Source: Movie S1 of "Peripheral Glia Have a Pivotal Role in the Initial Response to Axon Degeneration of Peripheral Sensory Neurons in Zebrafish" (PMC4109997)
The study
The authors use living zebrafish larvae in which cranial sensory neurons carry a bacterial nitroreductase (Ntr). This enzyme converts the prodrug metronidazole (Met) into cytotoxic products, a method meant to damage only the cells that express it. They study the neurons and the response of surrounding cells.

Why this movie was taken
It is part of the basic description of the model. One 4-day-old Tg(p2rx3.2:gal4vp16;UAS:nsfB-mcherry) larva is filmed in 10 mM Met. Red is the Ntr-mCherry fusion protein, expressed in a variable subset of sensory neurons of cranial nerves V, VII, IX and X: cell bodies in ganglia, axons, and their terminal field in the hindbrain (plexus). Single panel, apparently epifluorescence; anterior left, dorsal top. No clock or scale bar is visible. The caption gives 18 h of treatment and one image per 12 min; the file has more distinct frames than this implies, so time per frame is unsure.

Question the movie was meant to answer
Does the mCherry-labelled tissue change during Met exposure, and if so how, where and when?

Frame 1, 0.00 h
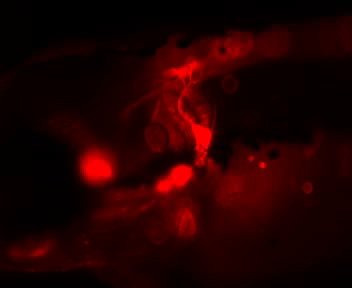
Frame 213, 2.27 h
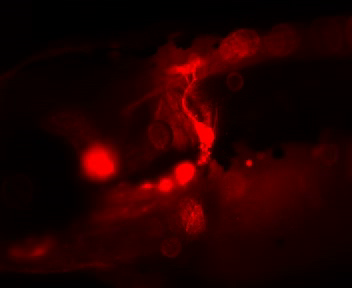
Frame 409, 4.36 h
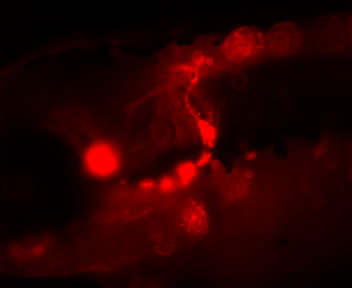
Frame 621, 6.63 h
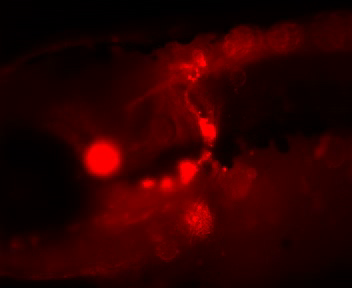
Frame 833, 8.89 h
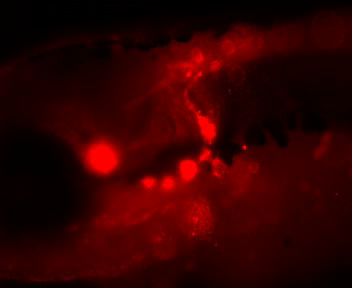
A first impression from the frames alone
A labelled body leaves the fork and travels around the plexus while the bundle is still continuous. Frames: a bright body appears at the fork near 3.0 h, sits beside the plexus at 3.59 h and lies at its dorsal-posterior edge by 4.10-4.63 h, while the bundle can still be traced. Inference: a resident phagocyte may take up Ntr-mCherry very early, before the axon is visibly broken. It could then be pruning or nibbling stressed axons rather than only clearing debris. A budding neuronal fragment or a pre-existing fluorescent cell is also possible.

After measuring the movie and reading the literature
A red speck leaves an unbroken nerve early
In one zebrafish larva, about three hours into drug treatment, one small red body detached from the forked nerve and travelled round its endings while the nerve was fading but not yet broken; it may be inside a scavenger cell, but this was not tested and similar red specks were beside the nerve from the start.

What would decide this finding cannot be tested here: there is no phagocyte marker on the body, no untreated red-channel movie and no second wild-type Met movie. The count is one body, one event, one larva.

That event is real. At nominal 3.0-3.2 h a bright spot is merged with the fork of the vagal sensory bundle. Between frames 304 and 310 it is drawn out sideways, and by 313 it is a separate round body. It moves up the posterior side of the plexus, reaches its dorsal-posterior edge at about 4.0 h, pauses, and turns back into the plexus around 4.9 h. Net travel is about 25 pixels, while the tissue drifts by no more than half a pixel. The bundle remains traceable.

The inference needs two corrections. First, this was not an undisturbed bundle. Between frames 200 and 313 its mean contrast fell by about a sixth and its weakest point fell from 55.8 to 29.7; the paper reports increased cell death in the ganglia by 2 h. Uptake from healthy axons is not shown. Second, labelled specks are present just behind the fork in the opening frames, and at about 1.5 h one approaches the bundle and merges with it. Whether these are the same body is unknown, but the body may have carried label before the drug could act, from normal clearance or ectopic expression. Its brightness hardly grew during travel.

A wandering phagocyte remains the most likely explanation: leaving, pausing and reversing suit a crawling cell better than a loose fragment. By eye, one panther larva, from a line poor in macrophages, beads mostly in place without a similar departure. Against this, tracking found one panther spot moving 18 pixels near the fork, and mobile-track counts did not separate the genotypes reliably. The paper's macrophage counts did not rise by 5 h. One foxD3 larva also lacks an early counterpart, but that mutation both removes glia and delays motile cells. A swelling moving along a faint posterior fibre is a serious rival, since part of the path follows a dim pre-existing arc.

The paper already describes this class of event: puncta from 2-3 h, then red motile cells moving into and out of the nerve, attributed mainly to macrophages or microglia. Of its figures I opened 1, 6 and 8; none shows this departure. Microglia taking material from intact axons, and carrying root debris into the CNS, are published elsewhere. What remains is one early example whose cause and link to the drug are untested.

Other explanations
The first overlaps the best explanation. (a) Pre-existing motile labelled cell, pre-loaded or ectopic, with no Met-specific uptake: 35%. For: specks at frame 1 and 133-157; other small red bodies behind the ganglia from the start; the paper notes ectopic expression. Against: the body is brighter than the early specks. (b) Axonal bleb or swelling transported along, or released from, a faint posterior fibre: 27%. For: a dim arc lies posterior to the plexus from the first frames and part of the path (about 203-208, 72-78) follows it; it is drawn out of the fork at 304-310; beading, and 1 tracked 18 px shift near the fork, occur in panther. Against: at 313-334 it lies outside the arc, and it pauses and reverses. (c) Glial cell with ingested debris: 10%. For: glia are implicated by the paper; 1 foxD3 larva shows no early equivalent. Against: the long excursion off the bundle; foxD3 loss also delays macrophages. (d) Drift, focus or compression artefact: below 3%.

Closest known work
Nearest: PMC4109997 (source, opened): same class of event, red motile cells moving in and out of the nerve within hours. Left over: one tracked body leaving before visible breakage, and specks beside the fork at time 0. PMC7963485 (opened, passages): microglia take label from intact RGC axons in live Xenopus; same idea of uptake from unbroken axons, but healthy CNS axons and a marked phagocyte. PMC4553390 (opened, passages): zebrafish spinal microglia reach and engulf UV-ablated neurons; marked cells, after damage. PMC6402705 (opened, passages): zebrafish microglia leave the cord at injured spinal roots, clear debris and carry it back into the CNS; similar CNS-entry site, but mechanical root injury, not Ntr/Met. PMC3780720 (not opened, search opening only): zebrafish peripheral axon degeneration requiring extrinsic cell types.

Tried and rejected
Drift as cause (registration at most 0.5 px). Duplicate/compressed frames as cause (24-frame refresh found, but movement also occurs between refreshes). Automated spot tracking gave 22 of 296 tracks moving at least 10 px here, 2 of 64 in panther (one of them 18 px near the fork) and 3 of 103 in foxD3; links are unreliable in the plexus, the field jump near frame 1561 can inflate the count here, and brightness differs between larvae, so it does not show a difference between genotypes. Body size in micrometres and true speed are not given: no scale, uncertain frame timing. A cell outline was looked for in difference images and not resolved. Growth of label by uptake: not shown, because identity with the early specks is unproved and flux was nearly steady in transit.

